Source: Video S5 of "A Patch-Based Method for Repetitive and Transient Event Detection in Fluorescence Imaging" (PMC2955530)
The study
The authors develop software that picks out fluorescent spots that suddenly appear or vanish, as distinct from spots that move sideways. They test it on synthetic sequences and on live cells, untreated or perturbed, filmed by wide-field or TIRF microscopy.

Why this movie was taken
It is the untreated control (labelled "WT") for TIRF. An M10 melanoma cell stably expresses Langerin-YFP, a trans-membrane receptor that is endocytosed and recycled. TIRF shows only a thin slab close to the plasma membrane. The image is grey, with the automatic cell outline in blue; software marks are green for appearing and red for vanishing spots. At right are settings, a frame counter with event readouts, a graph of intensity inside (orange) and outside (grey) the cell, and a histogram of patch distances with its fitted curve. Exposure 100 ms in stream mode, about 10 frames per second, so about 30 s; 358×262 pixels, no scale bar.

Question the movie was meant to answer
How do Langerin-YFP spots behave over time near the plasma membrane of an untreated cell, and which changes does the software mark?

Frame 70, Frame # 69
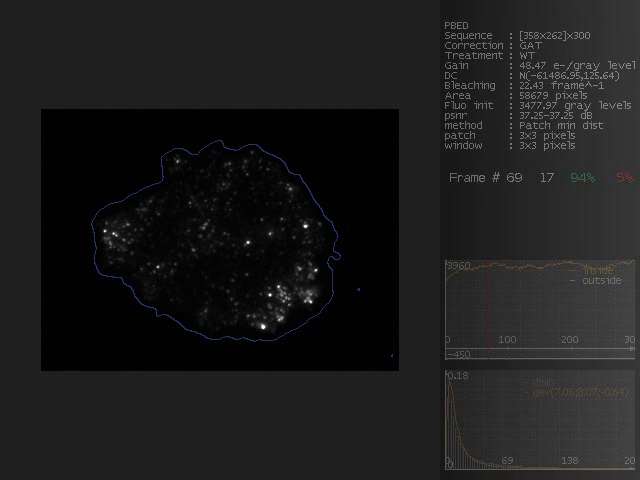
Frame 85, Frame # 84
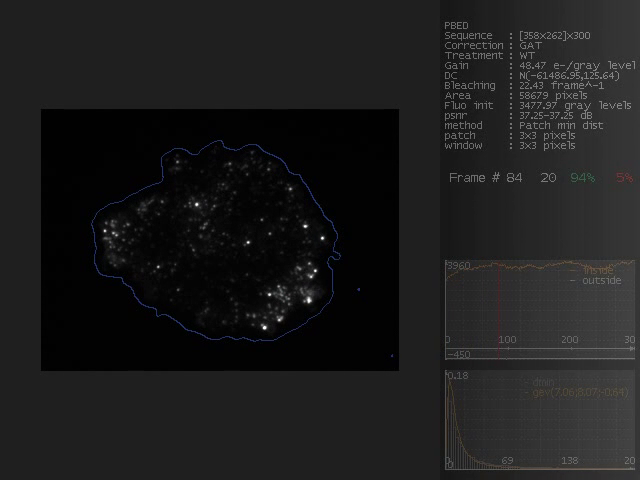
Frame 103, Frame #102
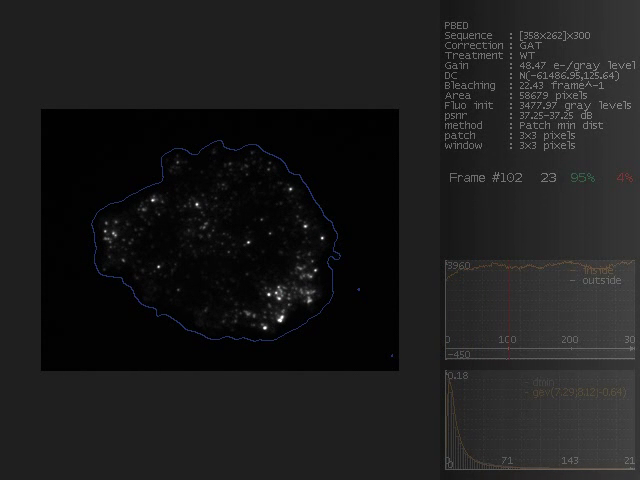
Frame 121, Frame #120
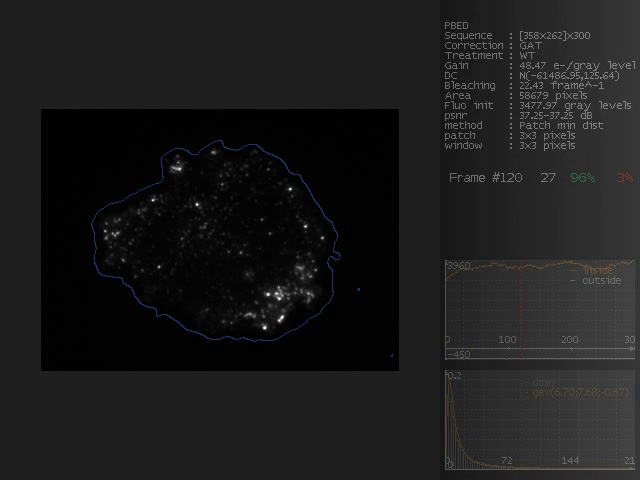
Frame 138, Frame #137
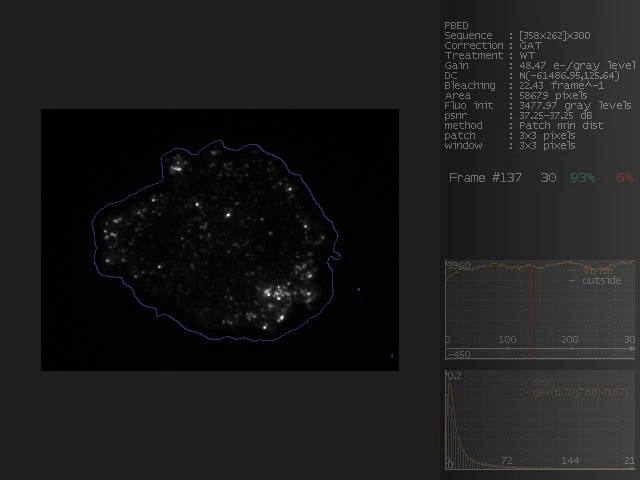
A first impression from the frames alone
The cell appears to load the same point of membrane several times over about 20 s. Seen: a compact carrier sits here by about clock 67 and is still visible at 119-153. The arrivals marked at 176 (bright by 178) and 245 (among the brightest by 247-248) fall on the same point, within about one or two spot widths by eye. A second core joins beside it at 268. The notes treated these as separate arrivals in a general area. Inference: a stable feature under the membrane, such as a microtubule end, a docking or fusion platform, or an endosome parked just above the TIRF layer, may keep delivering to one address. Alternatively, one carrier may stay there and bob in depth or be topped up, since faint signal remained at the site between bursts.

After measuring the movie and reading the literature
Repeated receptor bursts in one small membrane patch
At one site in one untreated cell, a recycling receptor brightened in five sudden steps, three with a glow spreading outward as if a carrier had fused, but the steps came from several neighbouring spots and chance grouping is not excluded.

The cause cannot be tested in this movie: one label, no fusion or docking marker. What follows concerns one site in one cell.

The first reader saw a spot near the upper right margin that seemed to be loaded repeatedly. The repeated brightening is real; the single point is only partly so. Intensity rises from near background in five abrupt steps, at clock 41, 61, 178, 247 and 268, and does not fall back to baseline between them. There is no drift, repeated frame or global jump. The software circles two of the five.

Locating the added light shows several addresses. Two of five steps, 61 and 247, agree to half a pixel after 18.6 s. The others lie about 2.4 to 5 pixels away. After 178 the older focus persists beside the new one, and at 247 mainly the northern focus brightens. One carrier moving in depth does not explain this.

Three of five steps (61, 178, 247) come with a faint ring of light reaching well beyond the spot for over a second. It exceeds about 99.9% of random place-times; the equally bright step 268 lacks it, and time-reversed steps rarely show it (2 of 31). In these cells EYFP acts as a fusion reporter and Langerin is often released slowly. I therefore infer, without a marker, three fusion-like bursts from two or more neighbouring compartments.

The tests of whether the site is special mostly went against it. Halos accompany 49 of 101 large steps outside the dense group, so three of five is ordinary (p=0.47). A triplet this tight has p=0.09-0.34. The close pair has p=0.03-0.06, and pair plus triplet 0.005-0.028, but both were chosen after seeing them. Large steps in general do cluster beyond the density-matched expectation. Coincidence in a busy margin remains open, as does whether 61 and 247 are one compartment reopening or two arrivals.

Video S6 (MyoVb tail) also contains places with repeated steps, so recurrence is not confined to this site or condition; its dim display makes halos hard to compare.

The source paper's Figure 1C-D shows one docking-and-spreading event in another cell, and Figure 8 counts events per cell; I found no treatment of recurrence at a site. The nearest known result is in neurons, where 12-19% of persistent receptor-fusion events are followed by another at the same location, attributed to one vesicle reopening. This is at most a single new example of that known kind. Imaging a pH-insensitive tag together with a docking marker would decide.

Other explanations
Rivals 1 and 5 compete with the best reading; 2, 3 and 4 are accounts of why the bursts are close and overlap with it.

(1) One carrier bobbing in depth: about 10%. Against: the old focus persists when 178 appears 3.3 px away, and 3 steps have a spreading halo. Steps 41 and 268, without halo, could still be carriers entering the evanescent field, and slow changes (clock 75-100) could be depth.

(2) A stable docking platform or microtubule end feeding one address (first reader's idea): about 15%. For: 61 and 247 agree to 0.2-0.5 px after 18.6 s; pair and triplet together p=0.005-0.028, chosen after the fact. Against: only 2 of 5 steps share the point; no marker.

(3) One compartment reopening (kiss-and-run), for the 61/247 pair only: about 35%. For: known for receptor vesicles, with residual signal between events. Against: 247 added more light than 61 (ring-inclusive core 153 against 76), so it needs refilling or fuller release.

(4) Coincidence in an active margin: about 40%. For: p=0.09-0.34 for the triplet, p=0.47 for the halo share; another coincident pair exists (136/183). Against: over all large steps, pairs within 4 px exceed density-matched expectation (30 against 9-16).

(5) Artefact (drift, focus, compression, gain): under 3%. No drift or duplicates; step 268 is a bright control without halo; time-reversed halos are 2 of 31.

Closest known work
PMC4217495 (opened) is nearest: in neurons, 12-19% of persistent TfR-, GluR1- and B2AR-SEP fusion events are followed by another at the same location; both spread laterally, signal between rarely reaches background, and two-colour imaging supports reopening of one vesicle. Same: repeat at one place, lateral spread, residual signal. Different: Langerin-YFP, melanoma cell, 18.6 s between the coincident pair, neighbouring resolved foci, and no marker.

PMC5525284 (opened): M10 Langerin-YFP TIRF; explains the single bursts (pH-sensitive EYFP, slow release). I saw no recurrence analysis in the parts read.

PMC6605799 (opened in passages): secretion hotspots beside focal adhesions; zones, not one sub-spot.

PMC11795275 (not opened): compound exocytosis in beta cells.

Left as new: one Langerin example in one M10 cell.

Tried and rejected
Cell masks in checks failed or covered only part of the cell; their statistics are discarded. Checks use the full mask. The event at (262.9,159.9), clocks 259/260, was counted twice; a check removes it. The first S6 run used absolute halo thresholds unsuited to its dim display and found 0 of 21 halo-positive and no cluster; a check, with lower step and ratio thresholds, finds 8 of 32 and repeated steps, so the earlier statement that S6 has no repeats is withdrawn. Fixed-position decomposition cross-talks between foci; free fits and difference images are preferred. Density nulls are partly built from the events themselves, so they are conservative.

